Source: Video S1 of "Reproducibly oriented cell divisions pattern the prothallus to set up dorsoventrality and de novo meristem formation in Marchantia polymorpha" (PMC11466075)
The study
The authors follow the liverwort Marchantia polymorpha from single-celled, haploid spores, using live confocal imaging, 3D reconstruction and mutants, to learn how its early body is built. A germinating spore divides asymmetrically into a primary rhizoid cell and an apical germ cell; the latter divides into a cluster of cells of variable shape, called the early cell mass.

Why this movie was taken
To track cell divisions in living sporelings, 3 or 4 days old at the start (the text and the figure legend differ). No mutation or treatment; the line serves as wild type. Two mScarlet markers, shown together in one greyscale panel, label nuclei (proMpROP:mScarlet-NLS) and plasma membranes (proMpUBE2:mScarlet-AtLTI6), so they show nucleus position and cell outlines. The nuclear signal disappears when a cell is about to divide. Z-stacks were taken about every 1 h, with white light between acquisitions; how they were projected is not stated. Several sporelings are in view. No clock is printed. Scale bar 50 µm.

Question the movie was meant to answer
Which cells of the sporeling grow and divide over time, in what orientation, and what shape results?

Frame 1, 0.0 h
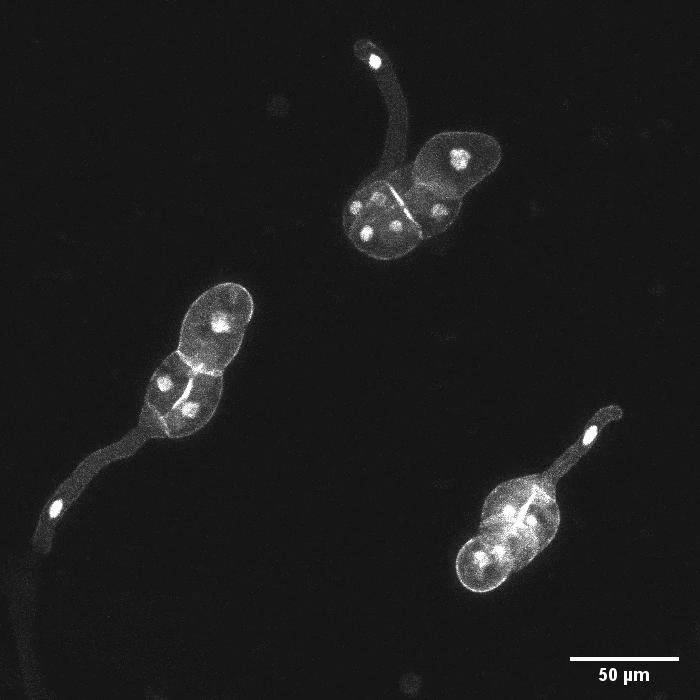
Each of these young haploid plants pairs one tip-growing rhizoid with a small early cell mass. The spore's first, asymmetric division set up these two fates: the rhizoid cell, known from other work to elongate at its tip for anchorage and uptake without dividing again, and the germ cell, whose descendants build the body. Plant cells are fixed to their neighbours by shared walls, so shape can come only from where cells expand, when they divide and how each new wall is oriented. The movie tests this: membrane-localized LTI6 outlines the cells, and loss of the nuclear signal will flag an approaching division.

The three sporelings have already passed through several divisions, but not to the same stage or in the same pattern. The left one shows three body cells, the lower right about four and the upper about six, judging by nuclei. In each, the single rhizoid nucleus has moved well out into the tube. In the left and upper sporelings, the cell bulging from the mass is much larger than its neighbours and holds one large nucleus, so it has probably expanded since its last division. Every visible body cell seems to have a nuclear signal, so none is evidently in mitosis. No dominant growing apex is yet established by this single frame.

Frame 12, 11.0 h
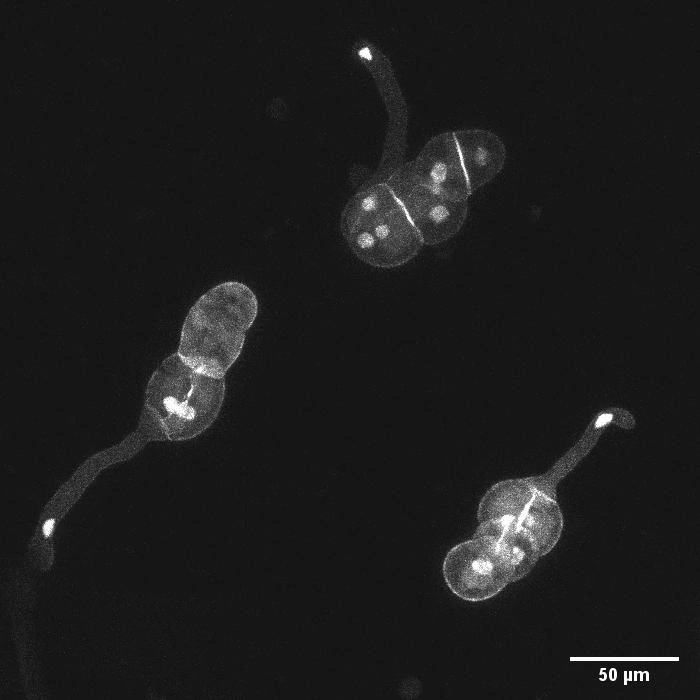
The large bulging cells are now being partitioned: after an expansion phase, each enters mitosis on its own schedule. In the upper sporeling, the big cell lost its nuclear signal at 5 h and by 6 h held two nuclei separated by a new wall across its long axis. The bulge's outline hardly changed, so this division subdivided existing volume and set up a short row of two cells. In the left sporeling, the equivalent cell has lost its nuclear signal since 10 h, leaving only diffuse fluorescence, as expected if envelope breakdown releases NLS-mScarlet. No new wall is visible there yet. In the lower-right sporeling, the cell behind the swelling end cell lost its nucleus at 10 h; a bright new wall and a nucleus are there at 11 h, so it too has probably divided.

In the left basal pair, the sister nuclei moved to opposite faces of their shared wall between 8 and 9 h and stayed there, so nuclei are actively repositioned, probably by the cytoskeleton; whether this precedes division is unclear. In the upper basal lobe, four nuclei were visible until about 7 h. One then left view near the flank as a faint blunt bulge appeared beside the old rhizoid's base by 8 h, probably an outgrowth starting near the limit of the imaged depth. The rhizoids remain single-nucleated and lengthened only modestly in view.

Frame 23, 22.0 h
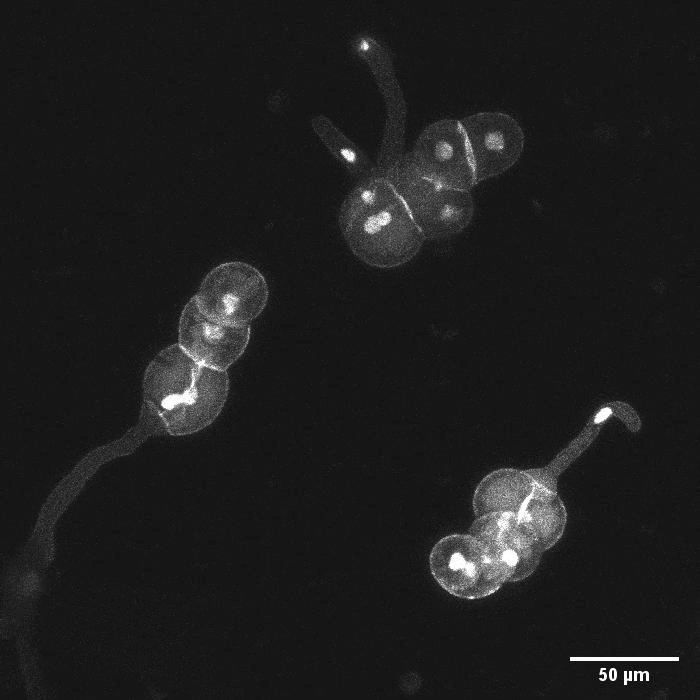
The body cells keep alternating expansion with division, and a new rhizoid is growing from the base of one plant. In the left sporeling, the cell in mitosis at 11 h had two nuclei by 12 h. Its daughters then rounded out on either side of a transverse wall, making a short row, as expected if turgor bulges the outer walls while the septum restrains the junction. In the lower-right sporeling, the end cell lost its nuclear signal at 20 h and had two nuclei by 21 h; the daughters partly overlap in depth. The upper sporeling's tip cell enlarged without dividing.

The upper sporeling now has a second rhizoid, growing where a bulge first showed at 8 h. A faint nuclear signal entered that bulge at about 13 to 15 h, after one of the four nuclei in the adjacent basal lobe had left view, so that lobe's cell probably formed it. In Arabidopsis root hairs, too, the nucleus reaches the growth site after the bulge forms (PMC13596882). The rhizoid's jump to about 30 µm between 19 and 20 h reflects a change in imaged depth, since the tube then lengthened only a few micrometres per hour. The left rhizoid's nucleus moved outward and faded, probably leaving focus rather than dividing.

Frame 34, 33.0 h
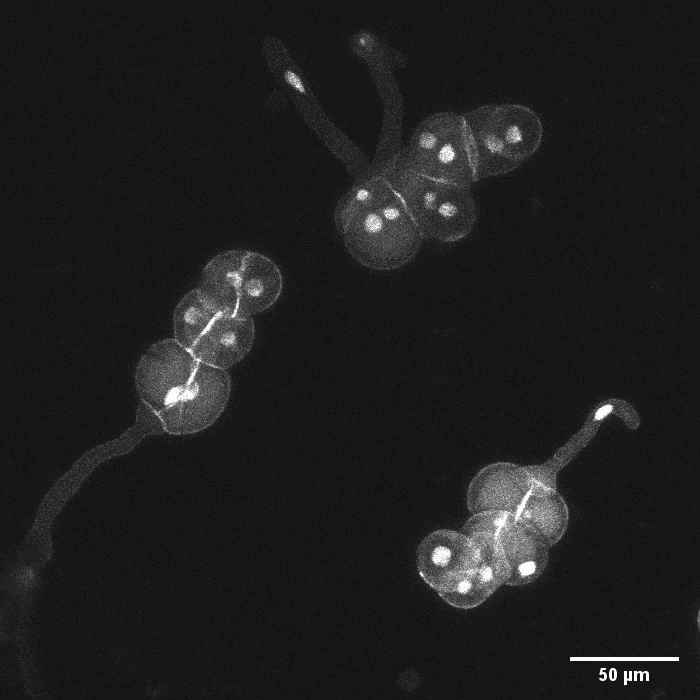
Division has switched plane, turning single-file rows into a wider cell mass. In the left sporeling, the middle cell had divided by 25 h. The end cell lost its nuclear signal at 29 h, had two nuclei at 30 h and a wall by 31 h. Both walls run roughly along the row, unlike the transverse wall before them. In the upper sporeling, the subterminal cell lost its nuclear signal at 24 h and had two nuclei at 25 h; the tip cell did the same at 27 and 28 h. Neither shows a clear wall between its nuclei, so these walls probably lie nearly flat to the view. A cell behind the lower-right end cell lost its nuclear signal at 31 h and had two nuclei at 32 h.

Division is not only at the tips. The upper sporeling's side lobe, next to the base, lost its nuclear signal at 32 h and has two nuclei now. The left basal pair, by contrast, has kept its nuclei against the shared wall, weakening the idea that this position signals imminent mitosis.

The second rhizoid lengthened about 44 µm since 22 h, its nucleus keeping pace behind the tip, supporting tip growth; the older rhizoids in view barely extended.

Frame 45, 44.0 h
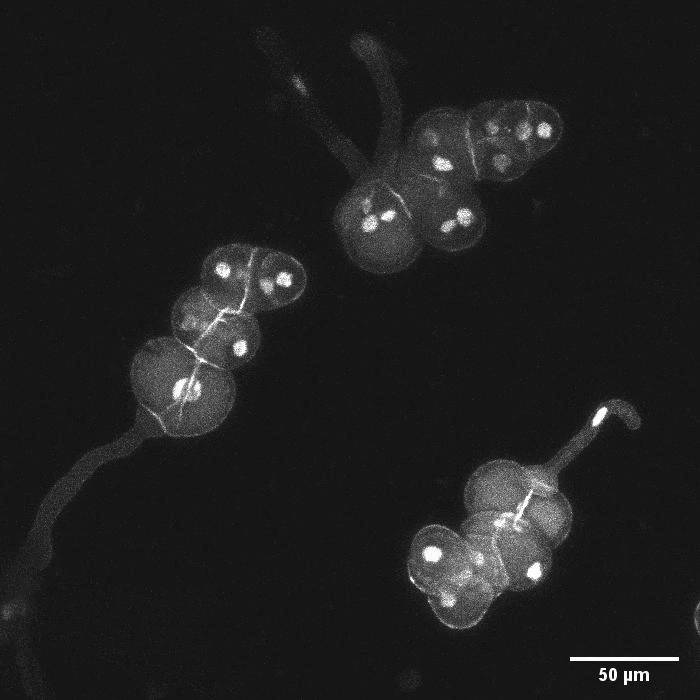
Division runs through both the end cells and the tier behind them, while the basal cells keep their nuclei and expand. In the left sporeling, both middle-tier sisters divided about 11 h after their birth: one lost its nuclear signal at 35 h, the other at 36 h, when a thin line crossed it, and that cell had two nuclei at 37 h. Both end-cell sisters lost their nuclear signal together at 42 h and had reformed nuclei at 43 h, about 13 h after their birth. The outer one had bulged markedly beforehand. Shared birth time probably keeps sisters roughly in step. The basal pair widened by about 5 µm without dividing.

In the upper sporeling, the inner of the two distal cells divided between 35 and 38 h, with a faint lengthwise wall following. The tip cell lost its nuclear signal at 39 h and had two nuclei at 40 h with a transverse wall, so neighbouring cells choose different planes. The side lobe's two nuclei overlapped from about 37 h and separated again after 41 h without any loss of signal, so this is not another division.

The lower-right end cell lost its nuclear signal at 34 h and regained it at 35 h, so it probably divided, with one daughter hidden in depth, before expanding again. The upper sporeling's newer rhizoid extended little after its earlier burst, although its fading tip may be leaving focus.

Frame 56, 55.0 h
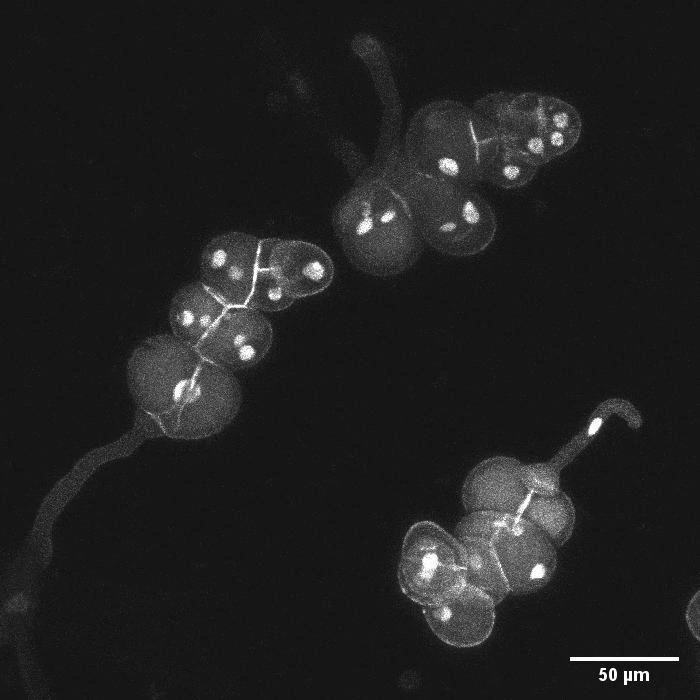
Division continues mainly toward the free ends, but the latest left-hand sisters have fallen out of step, so shared birth time does not guarantee synchrony. In the left sporeling's end lobe, the inner cell's nuclear signal broke into faint patches at 54 h. By 55 h a small nucleus lay in a side bulge and a short new wall met the older septum as a T, so that cell has probably divided about 12 h after its birth. Its outer sister kept its nucleus and expanded outward.

The middle tier shows a second nucleus in each half by about 50 h. These are probably daughters of the divisions at 35 to 37 h coming back into view, because the brighter nucleus of one half never lost its signal; the other half faded at 45 h and is less certain.

In the upper sporeling, distal cells divided one after another: the inner tip cell lost its nucleus at 47 h and had two at 48 h, the cell beneath it dimmed at 49 h and held a smaller, brighter nucleus at 50 h, and the outermost nucleus became two at 52 h. The lower-right end cell lost its nuclear signal at 49 h and had two nuclei at 50 h, about 15 h after its previous mitosis; nested outlines by 55 h suggest daughters stacked in depth. The basal cells kept their nuclei, and the rhizoids in view barely lengthened.

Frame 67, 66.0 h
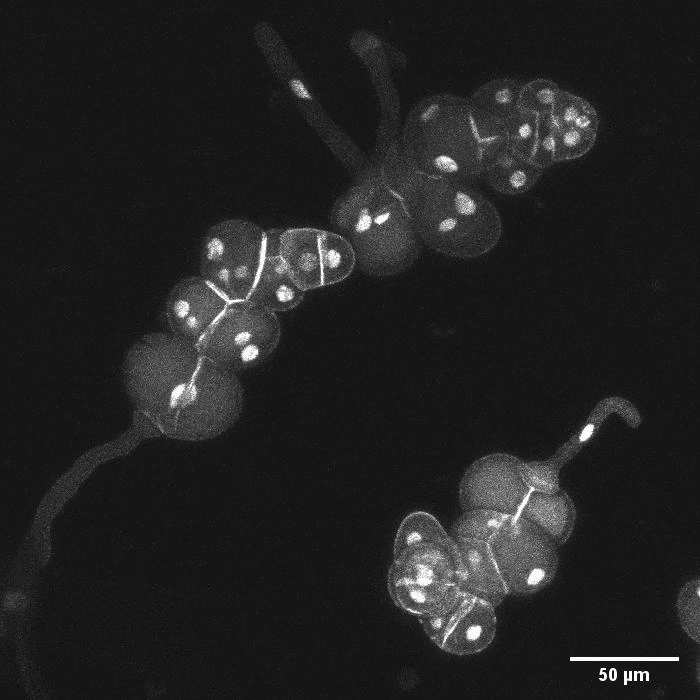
Distal cells keep cutting the lobes into smaller cells, while the basal cells stay out of mitosis. In the left sporeling, the outer end cell had two nuclei at 58 h and a wall by 59 h, about 15 h after its birth. Its straight wall crosses the lobe's long axis, after expansion that had mainly extended that axis. Behind the older septum, a deeper nucleus blurred at 56 h and was a pair at 57 h, giving that region three nuclei: a further division away from the very tip.

In the upper sporeling, one of the two tip nuclei and the nucleus behind the septum both vanished at 62 h. By 63 h extra nuclei occupied both regions, and a new wall split the inner cell: two neighbouring divisions within about 2 h, whether coordinated or by chance. The lower-right side cell lost its nuclear signal at 61 h and had two nuclei and an oblique wall at 62 h, and its end cluster gained nuclei and a wall between them.

The upper sporeling's newer rhizoid reappeared abruptly at 65 h where its faint trace already lay, so it came back into the imaged depth rather than growing anew.

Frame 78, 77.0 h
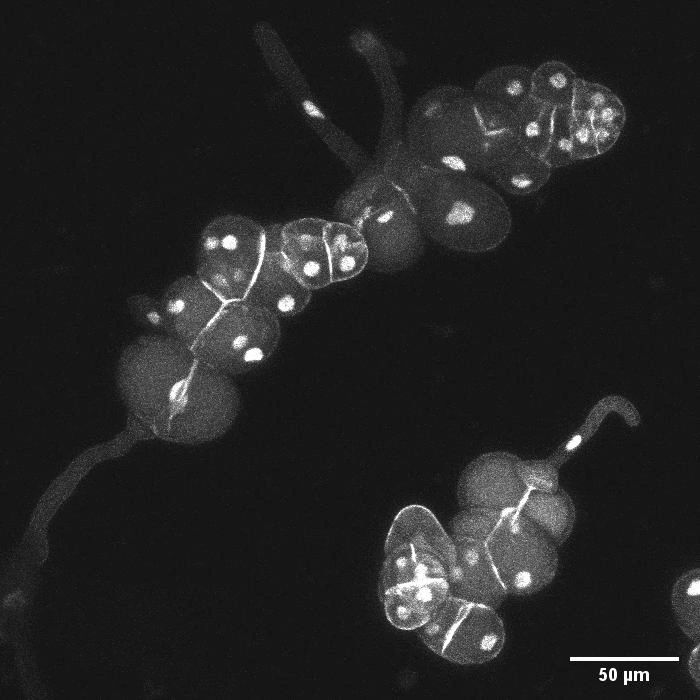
Lobes keep extending through division at their ends, while an older tier puts out a new rhizoid. In the left sporeling, the outer end cell lost its nuclear signal at 70 h and had two nuclei at 71 h, about 13 h after its birth. They lie across the lobe's axis, so the division plane has probably turned from the previous transverse wall. A nucleus in the tier behind blurred at 72 h and was a pair by 73 h.

On the middle tier's outer flank, a blunt bulge appeared at about 67 to 68 h. The smaller of that half's two nuclei moved toward the flank and left view as a faint one reached the bulge's base at 71 h and lay inside by 74 h. A cell of the divided tier has therefore probably become a rhizoid, its nucleus following the bulge.

The upper lobe advanced several micrometres; one tip cell lost its nuclear signal at 71 h and had two nuclei at 72 h and a wall at 73 h. The lower-right cluster lost a nucleus at 69 h and shows nuclei on both sides of a strong crosswall from 70 h. Its elongated lobe has had no nuclear signal since 76 h, so division is probably under way.

Two rhizoid nuclei moved about 7 and 11 µm back toward the body while their tubes barely lengthened, so nuclear movement here does not require tip growth. In the upper side lobe, two nuclei converged, perhaps against a shared wall or merely overlapping in depth.

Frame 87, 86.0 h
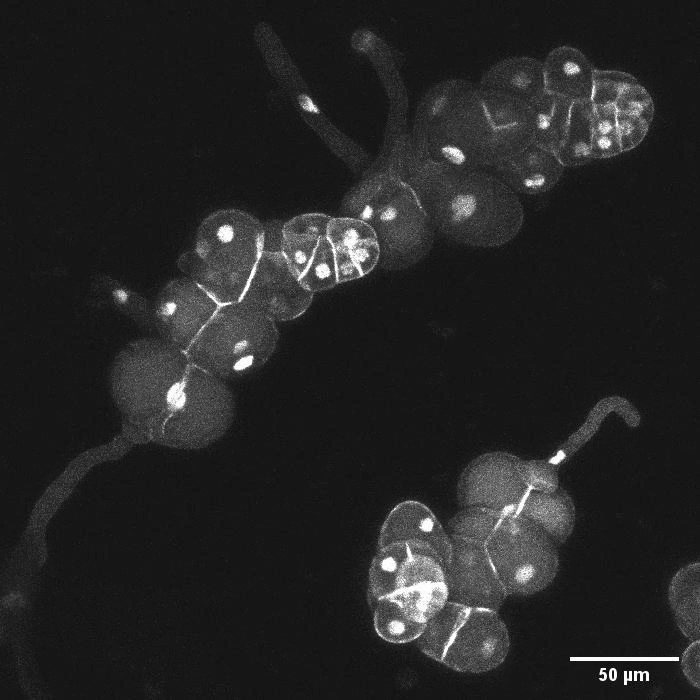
The growing ends are cutting themselves into smaller cells faster than they enlarge. In the left sporeling's end lobe, the inner cell's lower nucleus became two between 82 and 83 h. An oblique wall separated them by 84 h, showing how quickly the partition follows mitosis. Of the two outer cells born at 71 h, one lost its nuclear signal at 85 h, when a faint line already crossed it, and had a wall and new nuclei by 86 h; its sister kept its nucleus. An older cell beneath this lobe dimmed at 85 h and has now almost lost its nuclear signal, so it too is probably entering mitosis.

In the upper sporeling, the cell just behind the tip row filled with diffuse fluorescence at 83 h and had two nuclei at 84 h, adding to a grid of walls as the lobe advances. In the lower-right cluster, the cell below the crosswall lost its nucleus at 84 h and regained nuclear signal at 85 h; the cell above it lost its nucleus only now. The elongated lobe regained one visible nucleus at 78 h without a clear new wall, so its division is unconfirmed.

The slender outgrowth has lengthened perhaps 15 to 20 µm with its nucleus moving outward, strengthening its identity as a rhizoid. Next to it, a tier nucleus moved to the flank and a second small bulge appeared beside it by 85 h. The lower-right rhizoid nucleus keeps retreating in a static tube, whereas the upper newer rhizoid's nucleus turned outward again after about 80 h.

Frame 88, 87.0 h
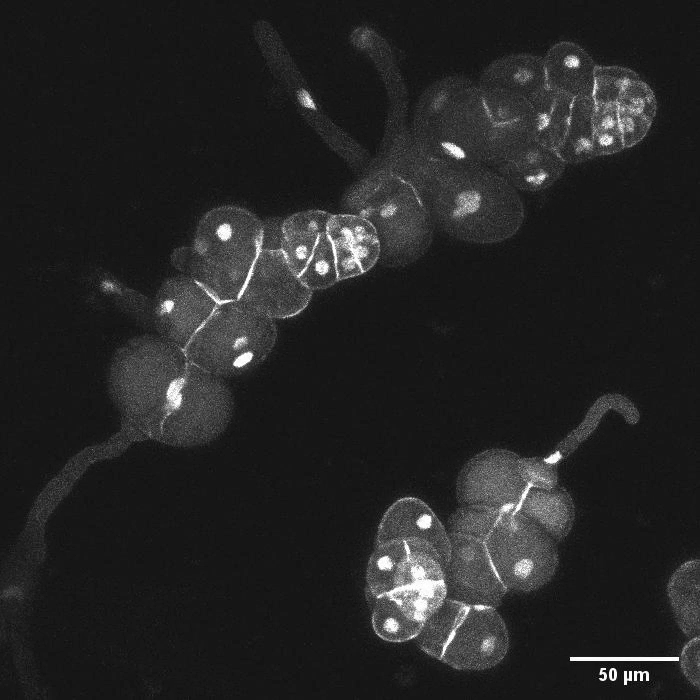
Mitosis is giving way to reassembled daughter nuclei at the growing ends. In the left sporeling's outer end cells, the crowded nuclear signal has resolved into at least four nuclei on both sides of the recent wall, while the lobe barely enlarged. In the lower-right cluster, the cell above the crosswall, diffusely bright at 86 h, again holds a distinct nucleus; the cell below, in mitosis two hours earlier than its neighbour, shows its own nuclei, so the two divided in quick succession rather than together. The older cell beneath the left lobe has lost even its faint central signal, consistent with mitosis, but no daughters or wall are visible, so its division remains unconfirmed.

The slender outgrowth's nucleus moved outward about another 7 µm, again as expected for a young rhizoid. Nearby, the small bulge protrudes about 2–3 µm farther from the mass, close to a nucleus that had moved to that flank, possibly another rhizoid initial.

Over the movie, expansion followed by distal divisions in changing planes produced irregular, elongating lobes, with larger, rarely dividing cells at the base.

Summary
Each sporeling turns one body axis into a branched cell mass by expanding cells, dividing them and fixing the daughters behind shared walls. At 0 h, three plants had a few body cells and a visible rhizoid with a single nucleus. Large bulging cells were first split across their long axis (5–12 h), making short rows. From about 24–33 h, some divisions turned lengthwise or into depth, widening the rows. A cell that lost its nuclear signal usually had paired nuclei in the next hourly frame, and often a visible wall within about 1–3 h.

Division then concentrated toward the free ends, but the tier behind them also divided (35–37, 56–57 and 72–73 h in the left plant), as did the upper plant's side lobe (32–33 h). By 87 h the tips were packed with small cells. The left basal pair showed no division but widened from about 36 to 57 µm.

New rhizoids came from older tissue rather than the tips. In the upper plant a bulge appeared on the basal lobe at 8 h, and in the left plant on the middle tier at 67–68 h. In both, a nucleus of that tissue left view nearby and one then appeared in the bulge, so a body cell probably converts into a rhizoid. A third bulge began at 85 h beside a nucleus that had moved to the flank. The older rhizoids in view barely lengthened.

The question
Partly answered. Distal cells divide most, while the oldest cells mainly expand; planes change between transverse, lengthwise and oblique, giving elongated, irregular lobes rather than a ball or simple filament. The 22, 55 and 77 h frames show this best: rows, then widened tiers and T-junctions, then subdivided tips.

The movie cannot give a complete lineage or all orientations, because cells overlap in depth and some walls lie flat to the view. The imaged depth also changed abruptly at about 20 and 65 h, when a rhizoid jumped into view. The apparent advance of the upper tip from 77 to 87 h includes movement of the body by several micrometres. Three plants cannot establish a general rule, and no stable apical cell is demonstrated.

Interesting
1. The left plant's outer lineage had new daughter nuclei at about 30, 43, 58, 71 and 86 h, a cycle of 13–15 h, while the related inner cell divided sooner, about 12 h after birth. A cell-autonomous timer or size threshold could explain this. Confidence is low to moderate, with one lineage. Track many lineages in 3D with a cell-cycle reporter, measuring volume at division.

2. The left basal nuclei stayed against their shared wall from about 9 to 87 h without visible division. This could reflect cytoskeletal anchoring, or vacuoles pressing the cytoplasm there. Persistence is clear; the cause is not. Image vacuoles, actin and microtubules, then depolymerize each filament system.

3. The lower-right rhizoid nucleus retreated roughly 24 µm toward the body between 55 and 87 h in a static tube. The upper plant's newer rhizoid nucleus also retreated once its tube slowed, but turned outward again after about 80 h, so retreat is not simply one-way. Nuclear position may respond to the end of tip growth. The movements are clear; the link is speculative. Arrest young rhizoids at the tip and test whether retreat follows and requires actin or microtubules.

